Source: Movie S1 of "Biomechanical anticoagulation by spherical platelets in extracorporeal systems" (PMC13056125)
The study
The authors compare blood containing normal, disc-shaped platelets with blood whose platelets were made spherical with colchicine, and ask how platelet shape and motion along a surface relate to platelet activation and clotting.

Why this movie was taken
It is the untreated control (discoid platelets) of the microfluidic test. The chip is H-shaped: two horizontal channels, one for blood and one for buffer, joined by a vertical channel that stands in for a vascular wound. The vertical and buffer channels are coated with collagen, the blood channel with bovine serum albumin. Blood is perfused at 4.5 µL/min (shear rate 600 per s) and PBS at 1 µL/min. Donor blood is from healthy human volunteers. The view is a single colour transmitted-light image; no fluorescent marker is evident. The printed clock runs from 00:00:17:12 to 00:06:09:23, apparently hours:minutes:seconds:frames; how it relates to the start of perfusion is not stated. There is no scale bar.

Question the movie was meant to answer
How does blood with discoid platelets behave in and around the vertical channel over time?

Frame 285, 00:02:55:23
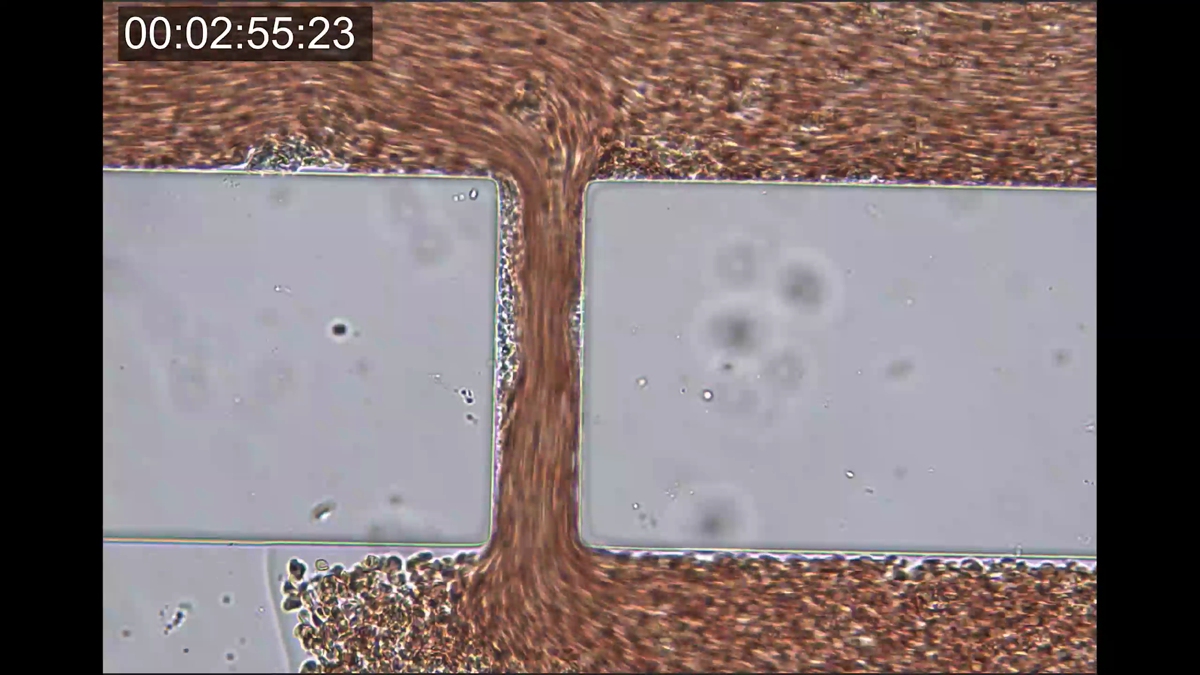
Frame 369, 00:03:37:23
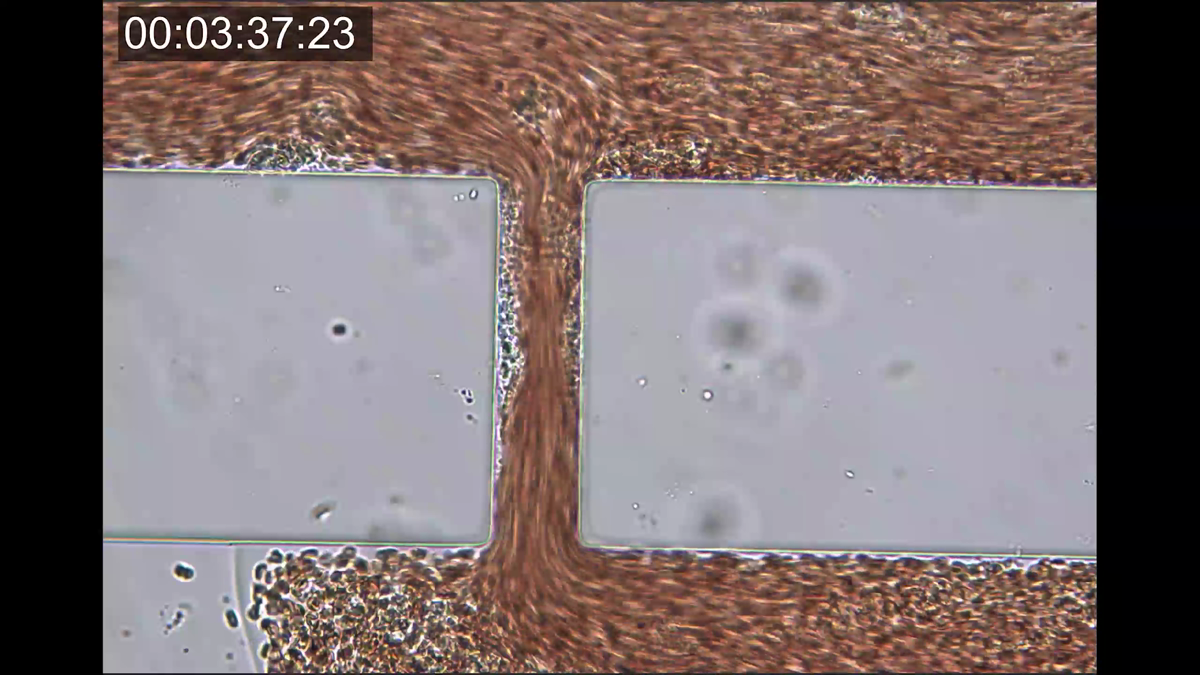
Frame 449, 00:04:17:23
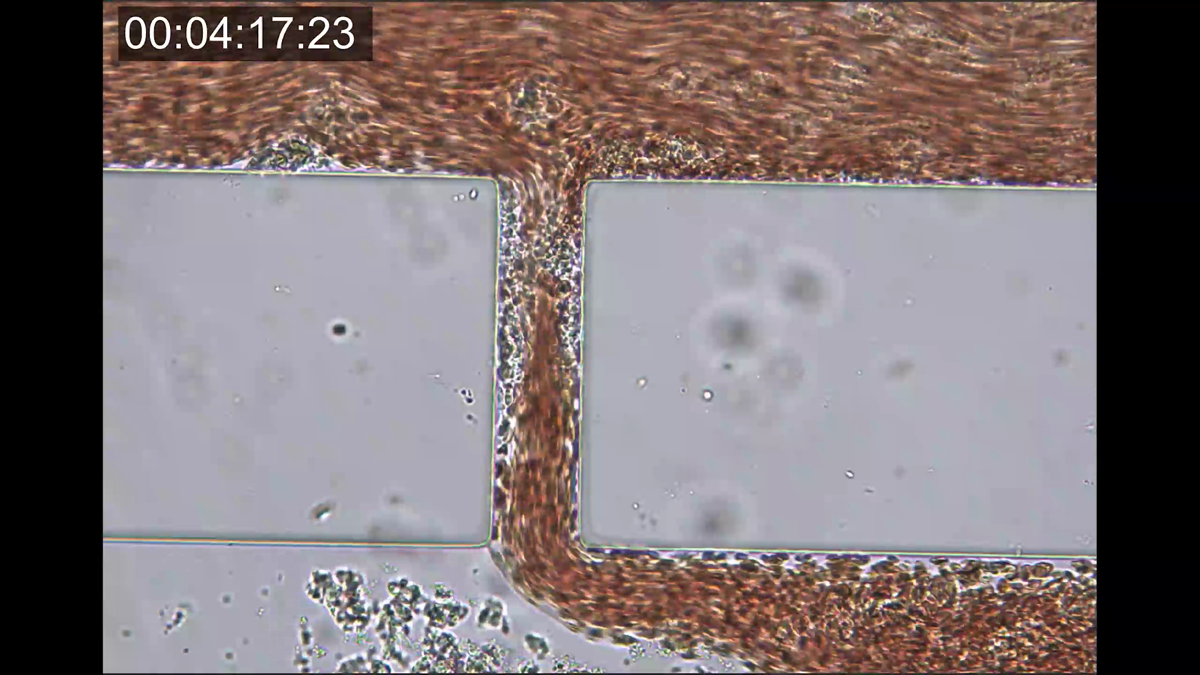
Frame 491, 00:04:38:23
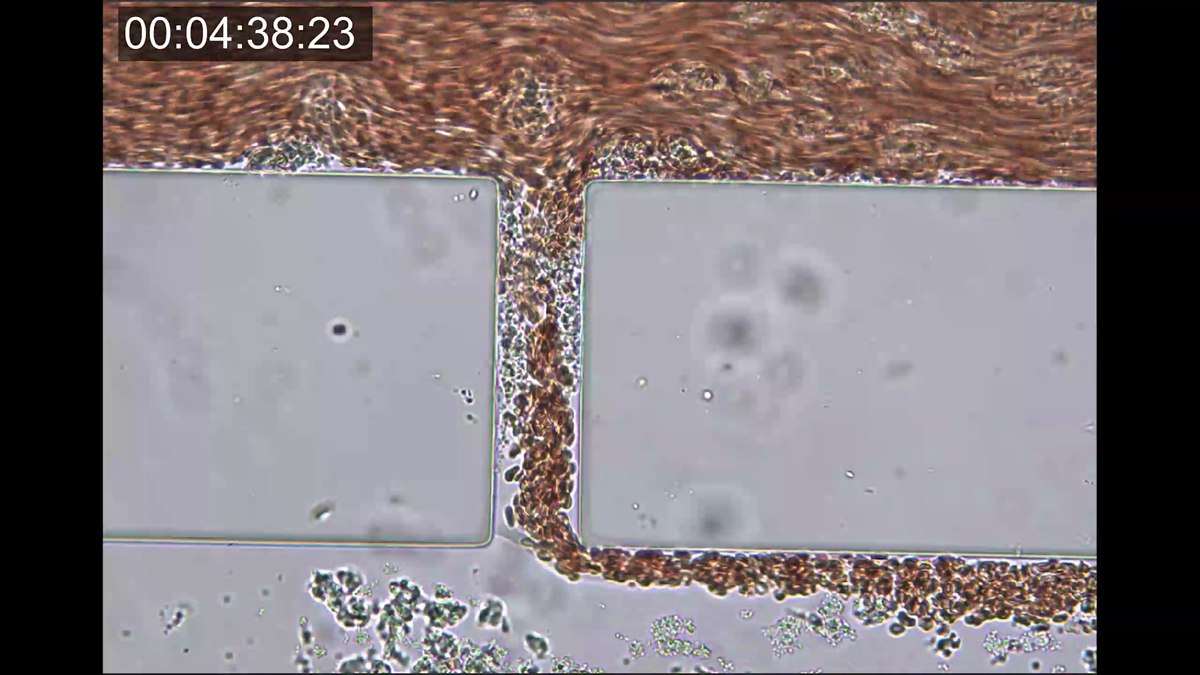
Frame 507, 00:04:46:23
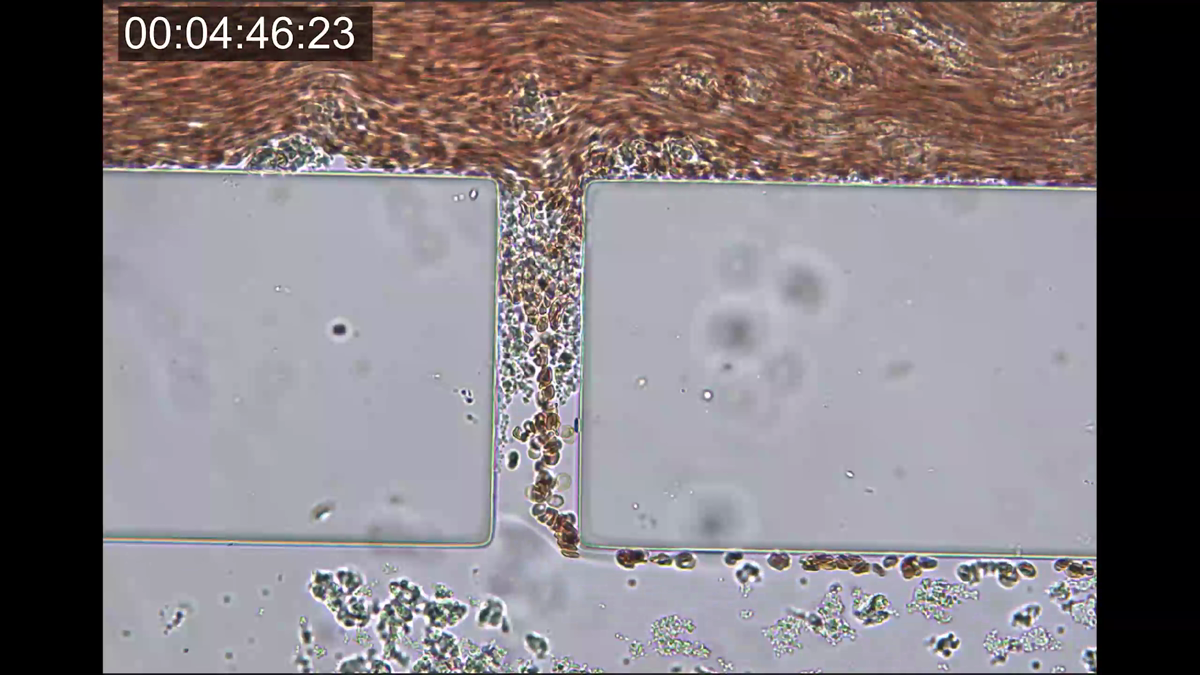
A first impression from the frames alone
The wound closes by a granular layer across mid-lumen, not by the side-wall deposits growing until they meet. Seen: by 2:55 the thicker wall deposit occupies about a quarter of the lumen and changes little up to 3:37. From about 3:07, fixed granular material appears between the walls, higher than the thickest part of the wall deposit, and red cells stream over or under it. It merges with both sides between about 3:45 and 4:17, and outflow then falls. Inference: platelets probably build from the collagen-coated floor or ceiling, and this out-of-plane growth may set closure time. Wall thickness measured in the image plane would then miss the decisive step. The switch from slow wall growth to fast bridging could reflect rising shear in the narrowed lumen, or simply a vertical deposit becoming thick enough to see.

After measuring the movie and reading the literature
A wound clot also grows across mid-channel
In one run (1 of 2 closing wounds filmed), a stuck granular patch appeared in mid-channel with blood still streaming across it, but a side-wall deposit then also grew fast before flow fell, so the patch is real while its role in closing the wound is untested.

First, what cannot be shown: these files have no depth information, no platelet label and only two wounds that close. Whether the mid-channel material sits on the floor or ceiling, and whether it causes closure, is untested.

What is seen is one event in one run. The left wall deposit occupies about 0.27 of the width at frame 285 and only 0.36 at frame 417. In between, a granular patch becomes fixed in the middle of the upper channel. Its texture persistence rises from 0.11 to 0.49, leaving baseline for good at frame 319, while the mid-channel lower down stays near zero, so slow flow or drift does not produce it. Moving blood lies on both sides of it and passes through the same pixels, so the patch fills only part of the depth and is not simply a wall deposit seen edge-on. Since something must hold it, floor or ceiling is the likeliest support; this is inference, helped by detached clumps elsewhere in these chips and by the coating method.

The stronger claim, that the wound closes by this layer and not by the side walls, does not survive. Between frames 377 and 449 a colourless zone spreads from the right wall across half the width at y 250-280. Slowing is first detected at frames 411-429, soon after that spread begins and about 100 frames after the island. Redness at the island level does start to fall earlier, at 327-353, so a joint contribution is reasonable. The spherical-platelet movie also develops mid-channel stuck clumps, of red cells, with persistence of 0.3-0.6 and stays open: such a patch is not sufficient, and persistence does not identify platelets. The half-spherical movie closes mainly from a thick left-wall deposit, with no separate island seen, although textured material crosses the last gap quickly. A weak entrance seed more than a minute earlier leaves a sudden switch in growth unproven.

The source paper shows a filled channel and a full-width plug but not the route, and it measures projected area rather than wall thickness. The nearest paper opened treats clots in an H-shaped chip in three dimensions with interacting walls; another shows puncture wounds closing from merging aggregates. What remains new is a single time-resolved example. Optical sectioning with measured outflow, in several runs and chip depths, would decide the island's role.

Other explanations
1. Side walls do close the wound, with the island a bystander or scaffold. For: right-wall growth at frames 377-449 is the large full-depth change nearest the slowing; S7; S2's non-closing clumps. Against: redness at island level starts falling at 327-353, before that growth. About 40%; a joint contribution is about 40%.
2. Island is a tongue or tether from a side wall or the entrance clot. Against: moving lanes on both sides at frames 341-361. A thin tether out of focus is not excluded. About 10%.
3. Island is stuck red cells, not platelets. For: brownish colour, no marker, S2's red-cell clumps give the same persistence, red plug at the end. Against: the zone later turns colourless and granular like the wall deposit. About 20% for the early island.
4. Artefact of slow flow, focus, drift or splice. Against: lower mid-lumen control near 0, drift 0.2 px or less, onset about 100 frames (about 50 s) before slowing. About 2%.
5. No switch in growth, only a deposit becoming thick enough to see. For: early entrance seed. Not excluded, about 50%. Rising shear as the cause is untested.

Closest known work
Nearest: PMC13218622 (opened), H-shaped bleeding chip with experiments (occlusion about 3.5 min) and 3D simulation in which growth on one wall affects growth on the opposite wall through shear. Left as new: a time-resolved brightfield example of a mid-lumen island joining side-wall deposits, in one run; not described in the passages I read.
PMC8445961 (opened): mouse jugular puncture closes from nucleated platelet pedestals and columns that merge, with trapped red cells. Same: discrete aggregates, not uniform inward growth. Differs: fixed tissue, electron microscopy.
PMC5802762 (opened): endothelialised bleeding chip, confocal, bleeding time; no surface-by-surface route in passages read.
PMC7596481 (opened): stenotic high-shear chips; nothing relevant to floor versus side wall found.
PMC6863762 (abstract only): platelet nets grow in patches at high shear.

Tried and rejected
Against the reading: right-wall spread before slowing, and S2's high mid-lumen persistence without closure; S7 closing from the left wall; island texture decays over about 20 s. Weak methods: persistence-based wall thickness fails after frame 417; redness-based left width fails at some levels (near 0.01 where the wall edge itself is coloured), so only the y 330-370 left values and the right-wall trend are used. S7 persistence is unreliable because of compression and low resolution, and its redness profile falls gradually with no clean island, so S7 was judged mainly by eye. Slowing is an image index (streak shortening), not a measured flow. Literature searches found no direct floor-versus-side-wall account; coverage is open-access titles and abstracts.

